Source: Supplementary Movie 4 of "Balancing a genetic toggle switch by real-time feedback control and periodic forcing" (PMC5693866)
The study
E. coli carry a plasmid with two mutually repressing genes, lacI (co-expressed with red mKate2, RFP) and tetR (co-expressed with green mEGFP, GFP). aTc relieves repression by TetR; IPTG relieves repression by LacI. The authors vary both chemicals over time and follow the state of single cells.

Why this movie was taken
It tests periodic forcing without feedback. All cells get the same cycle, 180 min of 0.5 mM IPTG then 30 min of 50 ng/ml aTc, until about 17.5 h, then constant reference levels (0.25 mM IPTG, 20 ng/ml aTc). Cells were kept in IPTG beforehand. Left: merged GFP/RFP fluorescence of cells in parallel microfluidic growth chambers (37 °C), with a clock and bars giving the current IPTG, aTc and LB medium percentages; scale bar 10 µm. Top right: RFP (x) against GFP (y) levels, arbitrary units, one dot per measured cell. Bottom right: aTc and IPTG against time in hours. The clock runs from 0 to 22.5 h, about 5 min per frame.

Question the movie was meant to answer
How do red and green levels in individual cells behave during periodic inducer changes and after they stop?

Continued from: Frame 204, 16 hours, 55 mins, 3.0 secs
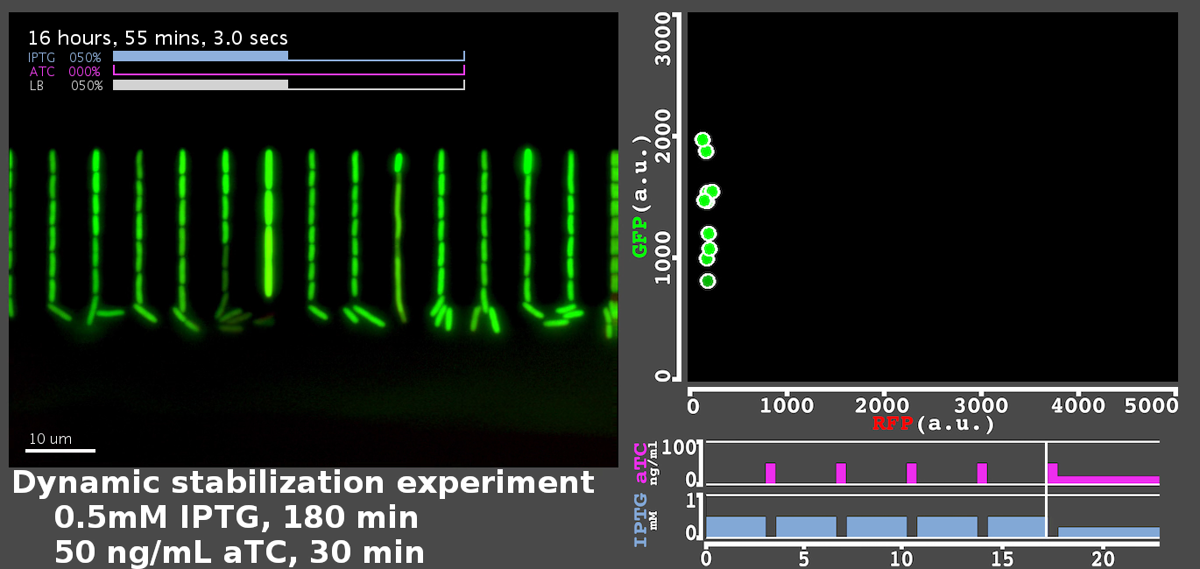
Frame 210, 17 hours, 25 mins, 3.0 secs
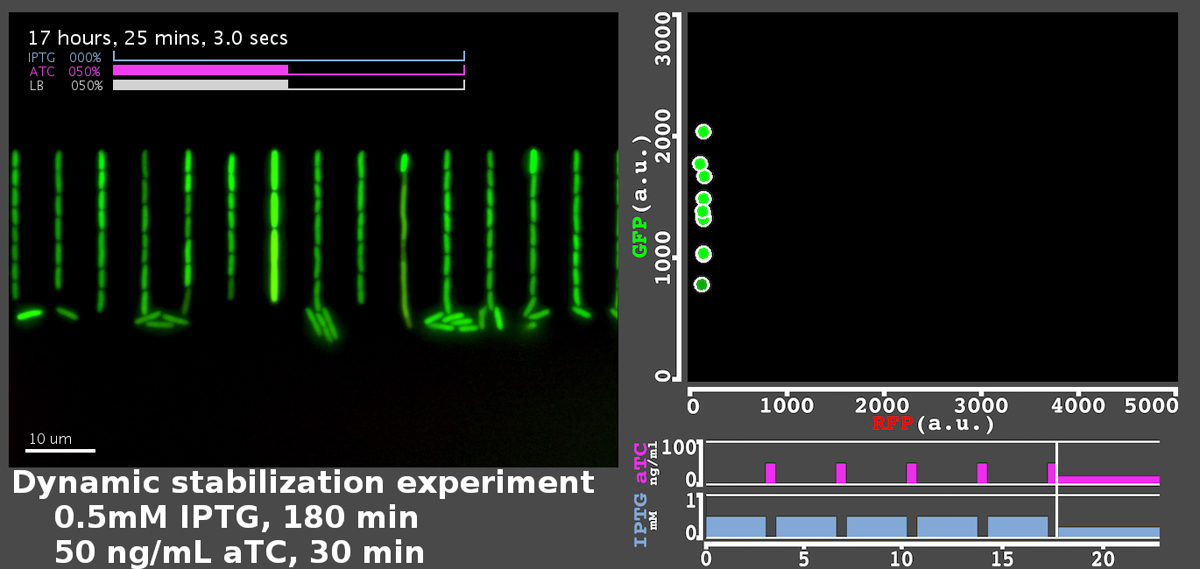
The fifth aTc pulse has run for about 25 minutes, but its effect on the circuit is still mostly hidden: every measured cell stays TetR-dominant. mKate2 drifts down from 130–230 to about 90–150, as leftover protein is probably diluted faster than newly made protein can mature. GFP no longer moves together. The second-brightest cell peaks near 1,980 around 17 h 05, then falls to about 1,770, while the brightest stays near 2,040 and the dimmest near 800. One intermediate cell first gains GFP, from about 1,200 to 1,330, so its late recovery probably carries into the pulse through mEGFP still maturing.

The uneven recovery therefore persists, and cells will meet the constant inducers from very different TetR levels. In one file, the dim cells below brighter ones are pushed out and swept away, so growth removes some of this diversity. The filament barely lengthens and still carries RFP, which keeps fading slowly, as expected for a cell that hardly dilutes its contents.

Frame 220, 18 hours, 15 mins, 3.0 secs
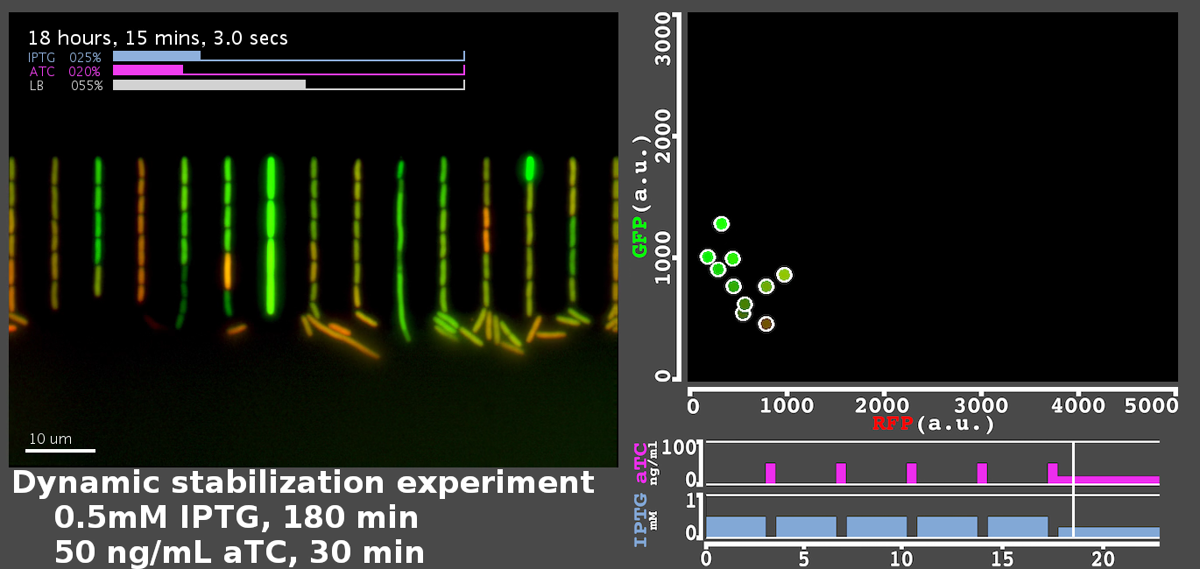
With periodic forcing over, the cells are caught mid-excursion by constant inducers, and some now carry as much mKate2 signal as mEGFP. Moderate IPTG (0.25 mM) inactivates LacI less fully, while remaining aTc keeps TetR partly disabled, so the usual rescue by full IPTG without aTc is gone. RFP leaves baseline around 17 h 40–50 and climbs fast, to 170–980 by 18 h 15; the highest cells already match earlier peaks, about 20–30 minutes sooner. GFP falls from 800–2,040 to 460–1,290, more slowly than dilution alone would give, so some TetR-side expression probably persists.

Starting TetR level matters but does not decide the outcome. The dimmest cell crosses furthest toward LacI, yet the most RFP-rich began at intermediate GFP. Strongly RFP-rich cells appear mid-file beside GFP-dominant ones, while the wide, long-celled file, which has almost stopped growing, resists. Spilled cells began GFP-dominant and turn RFP-rich early, reviving better medium access as an explanation.

The filament stays in its file and gains no visible RFP. The swollen cell above it, unchanged in length for nearly 18 hours, loses much of its brightness within about ten minutes around 17 h 55. That is far too fast for dilution, so it probably leaked its contents through a damaged envelope. Whether any cell has flipped is still open.

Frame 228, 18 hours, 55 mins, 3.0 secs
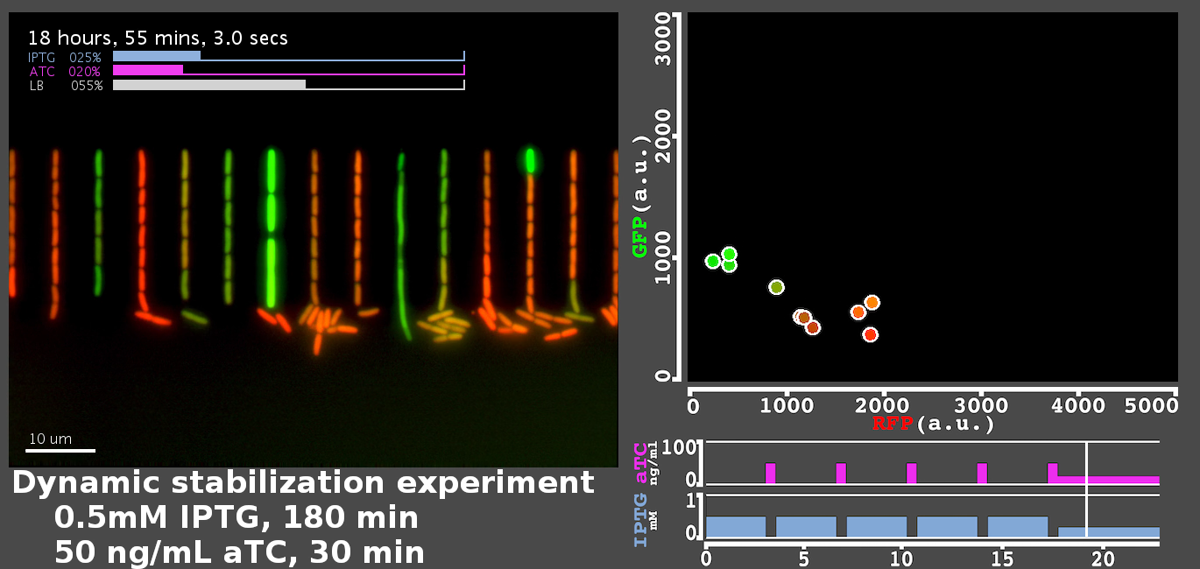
The population is splitting in two under constant inducers, as expected of a bistable toggle. Six of ten measured cells now lean toward LacI, with RFP of about 1,140 to 1,880, roughly double earlier peaks, and GFP down to 370–640. In earlier cycles RFP turned over at about this delay after the pulse; here it still climbs. Holding 1,880 against growth dilution needs continued synthesis, so their lacI-mKate2 promoters are probably open, with LacI reinforcing the drift. GFP falls more slowly than dilution predicts, so tetR may not yet be fully shut.

Three cells hold GFP near 950–1,030 while RFP levels off at 240–410, suggesting that enough TetR survived to restrain lacI. One lies between, near 890 and 760, apparently undecided.

The file below the remaining swollen cell becomes RFP-rich while that cell, which has never visibly grown, stays GFP-dominant; without growth it neither dilutes its GFP nor tests the switch. Another file sheds its RFP-rich outer cell, leaving GFP-dominant relatives. Spilled cells now largely match their files, so inherited state probably matters as well as medium access.

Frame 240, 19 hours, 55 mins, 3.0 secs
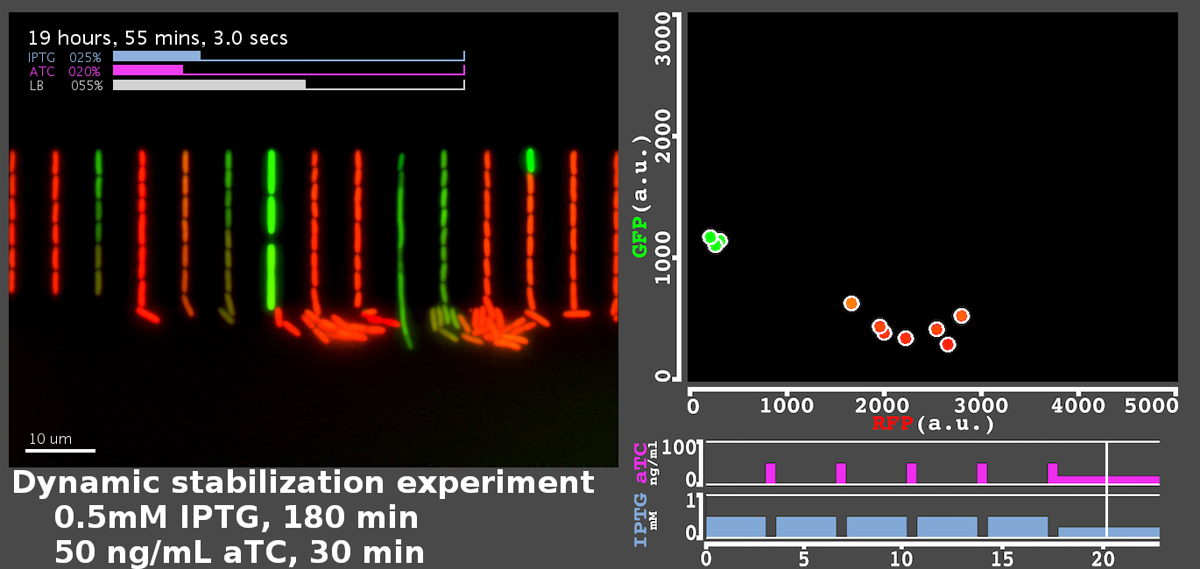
The toggle is now completing its split: constant inducers leave two self-reinforcing states, and mutual repression drives cells apart. The previously undecided cell commits to LacI. Its RFP rises from about 890 to 1,670, gaining more in each successive ten minutes, as expected if accumulating LacI weakens TetR and further opens lacI-mKate2. The other six LacI-leaning cells also climb, to about 1,960–2,800, so none has reached a plateau. The remaining three go the other way: GFP rises from 940–1,030 to 1,100–1,170 while RFP falls to 200–310, showing that TetR has regained control.

GFP in the LacI-leaning cells falls only to about 290–630, far less than growth dilution alone would remove. IPTG probably keeps some LacI inactive and tetR leaky, although background signal could contribute; slower growth does not, since ordinary files still double about every 35 minutes.

Some GFP-dominant files keep mixed cells nearer their open ends. At one mouth, mixed spilled cells give way to more GFP-dominant ones, so growth flushes out some intermediates while others resolve. The remaining swollen cell and the wide, long cells stay GFP-dominant, but they hardly grow, so they say little about the switch.

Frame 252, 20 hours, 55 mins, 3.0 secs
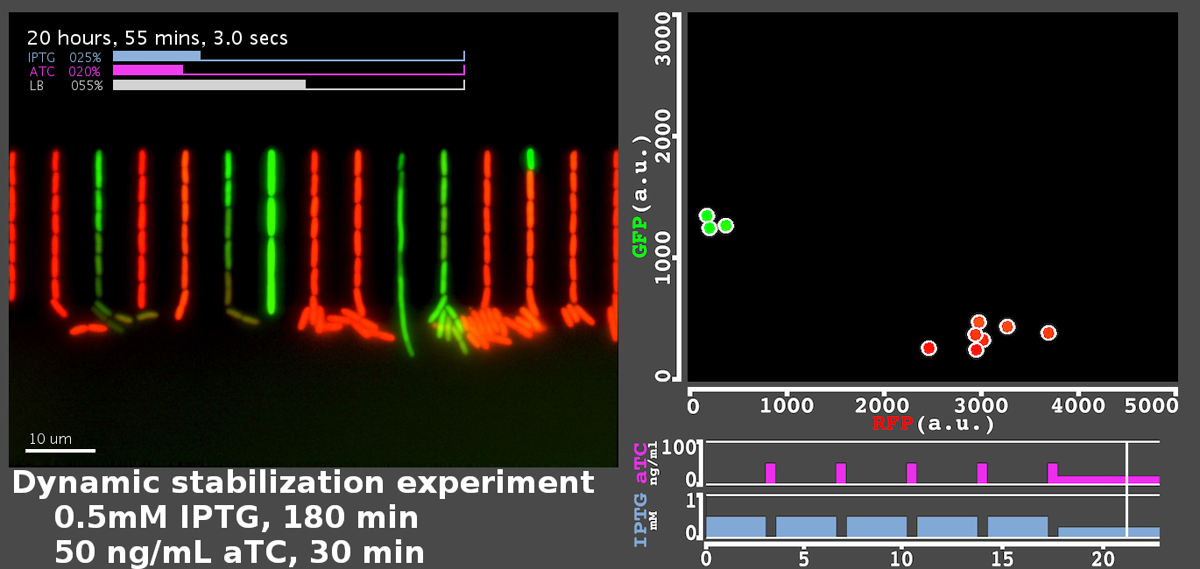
The two toggle states are now well separated and each is settling, so the split looks like stable memory rather than passing drift. The late-committing cell joins the LacI group: its RFP rises from about 1,670 to 2,970, gaining up to 280 per ten minutes at first but only about 100 in the last, as expected when growth dilution catches up with an open lacI-mKate2 promoter. Others flatten near 2,460, 2,950 and 3,270, while one climbs faster, to about 3,690. The plateaus differ, perhaps through plasmid copy number or growth rate.

In this group GFP falls only to about 250–480, strengthening the case for a low residual level.

The three TetR-dominant cells rise to GFP of about 1,240–1,350. RFP falls in two but edges up to 370 in the third, probably because aTc leaves lacI slightly leaky. No measured cell changes sides. Dim mixed cells persist mainly at the mouths of GFP-dominant files, so some leaving lineages are still unresolved.

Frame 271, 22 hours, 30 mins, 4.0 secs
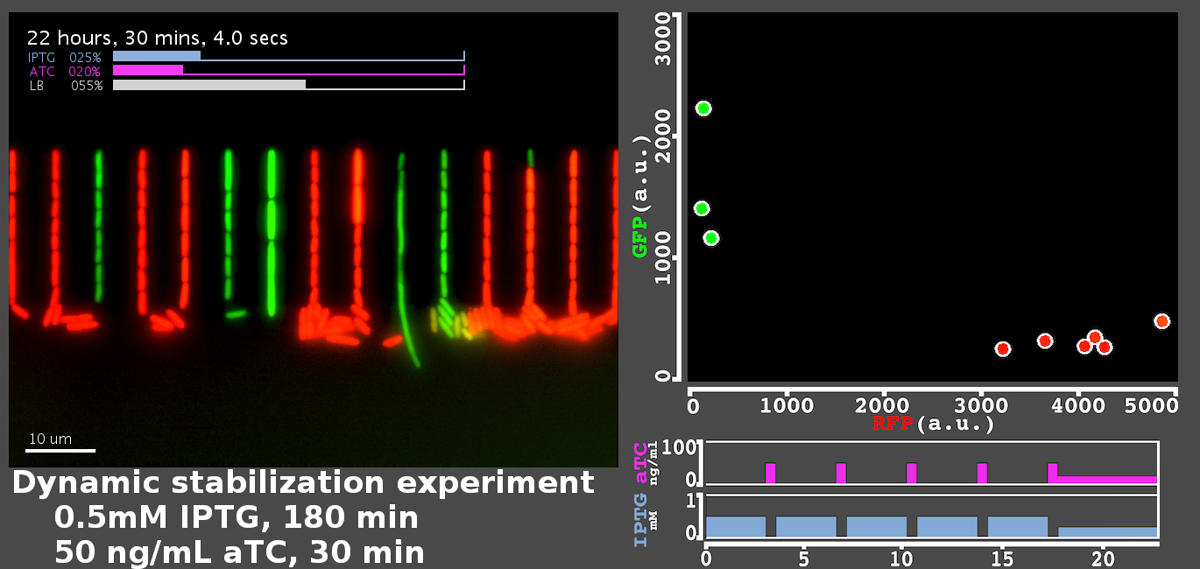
The toggle ends in two persistent states: for over 90 minutes under constant inducers, no measured cell switches sides, whereas periodic forcing kept all of them on repeated, recoverable excursions. The LacI-dominant cells are not at steady expression, though. RFP in the six that stay on the plot rises from about 2,460–3,270 to 3,220–4,850, so the flattening I noted was premature. The fastest climber reaches about 4,790 at 21 h 15 and then probably passes the plot's limit of 5,000. It is most likely the closed-end cell that becomes long and very RFP-bright: its doubling slows to about an hour while ordinary cells still double about every 35 minutes, so reduced dilution would help RFP accumulate.

In the TetR-dominant group, GFP diverges to about 1,160–2,230 while RFP falls to 110–220, including in the cell I thought leaky. Most plotted values of both reporters rise in the last 15 minutes, but division in ordinary files does not slow and GFP in the images shows no clear matching rise, so this may be a measurement effect.

Growth expels mixed cells from two GFP-dominant files by about 21 h 40, leaving cells of one state. The second swollen cell, unchanged in length for about 20 hours, shrinks and then loses much of its GFP within about 15 minutes around 21 h 15, as the first did. That is too fast for dilution; it probably lost membrane integrity.

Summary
LacI and TetR repress each other in these E. coli, so whichever dominates sustains its own state; IPTG favours TetR/GFP and aTc favours LacI/RFP. From 0 to 3 h under IPTG, measured cells stay TetR-dominant (GFP about 1,050–1,900 at the start, RFP near 100). Each of the first four aTc pulses lets lacI-mKate2 escape: GFP falls and RFP peaks about an hour after aTc ends, at roughly 270–960 across cells and cycles. Returning IPTG inactivates LacI, and excess RFP then halves about every 35–45 min. Cells in ordinary files double about every 35 min throughout, so growth dilution of a stable reporter explains most of that fall. Cells recover by about 6 h 35, 9 h 55, 13 h 30 and 16 h 55, most unevenly the last time. The fifth pulse ends in constant inducers, so RFP keeps rising. By 18 h 55 the cells are splitting; by 19 h 55 seven of ten lean toward LacI and three toward TetR. No measured cell then changes sides, although expression still drifts at 22 h 30.

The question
During forcing, measured cells make repeated, roughly synchronous excursions that differ in size, and return to the TetR-dominant side (6 h 35, 13 h 30). After forcing, they diverge from mixed levels (18 h 15) into separated states (22 h 30): three cells at GFP 1,160–2,230 with RFP 110–220, and six at RFP 3,220–4,850 with low GFP, the seventh having left the plot near 4,790 at 21 h 15. The movie answers this clearly for the ten measured cells, which match the closed-end cells of ten normally growing files; the swollen cells and the wide, slow file appear not to be plotted. It answers only partly whether forcing itself stabilises an undecided state: cells started in the TetR state and spent most of each cycle there, no run under constant inducers from the start is shown, and release followed an aTc pulse that had already pushed them toward LacI. The companion movie with 120-min IPTG phases helps. There, measured cells hover at mixed levels in the later cycles (about 8–15 h; RFP roughly 160–1,470, GFP 280–1,240), and all eight that can be distinguished at the end are LacI-dominant. The balance of IPTG to aTc time therefore probably sets where forcing holds the cells and which fate they favour on release.

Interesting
Impaired growth prolongs memory of a pulse. After the third pulse, a filament's RFP takes about 3 h to halve, against about 35–45 min in measured cells; over the same time (13 h 30 to 17 h) it lengthens only about 1.5-fold. Less dilution is the likely main cause, but its RFP falls faster than its length grows, so bleaching or turnover probably contributes. A bleaching control and a degradable reporter would separate these.

Starting GFP biases fate but does not settle it. Of the three brightest measured cells at 17 h 25, two stay TetR-dominant and one commits late to LacI, while the third TetR-dominant survivor began at intermediate GFP. Plasmid copy number, growth or inducer uptake could contribute; I am fairly sure of the mismatch but not its cause. Tracking lineages with a plasmid-count label or an integrated circuit would help.

Files become uniform partly because each is refilled from its closed end. Mixed files at 18 h 15 and 20 h 55 end in one state as growth pushes older cells out, so a uniform file need not mean that relatives decided alike. The GFP-bearing cell above an RFP-rich file at 22 h 30 is not a real exception: it is the remnant of a swollen cell that never visibly grew. Comparing sisters' fates before either is expelled with those of unrelated cells would test inheritance.

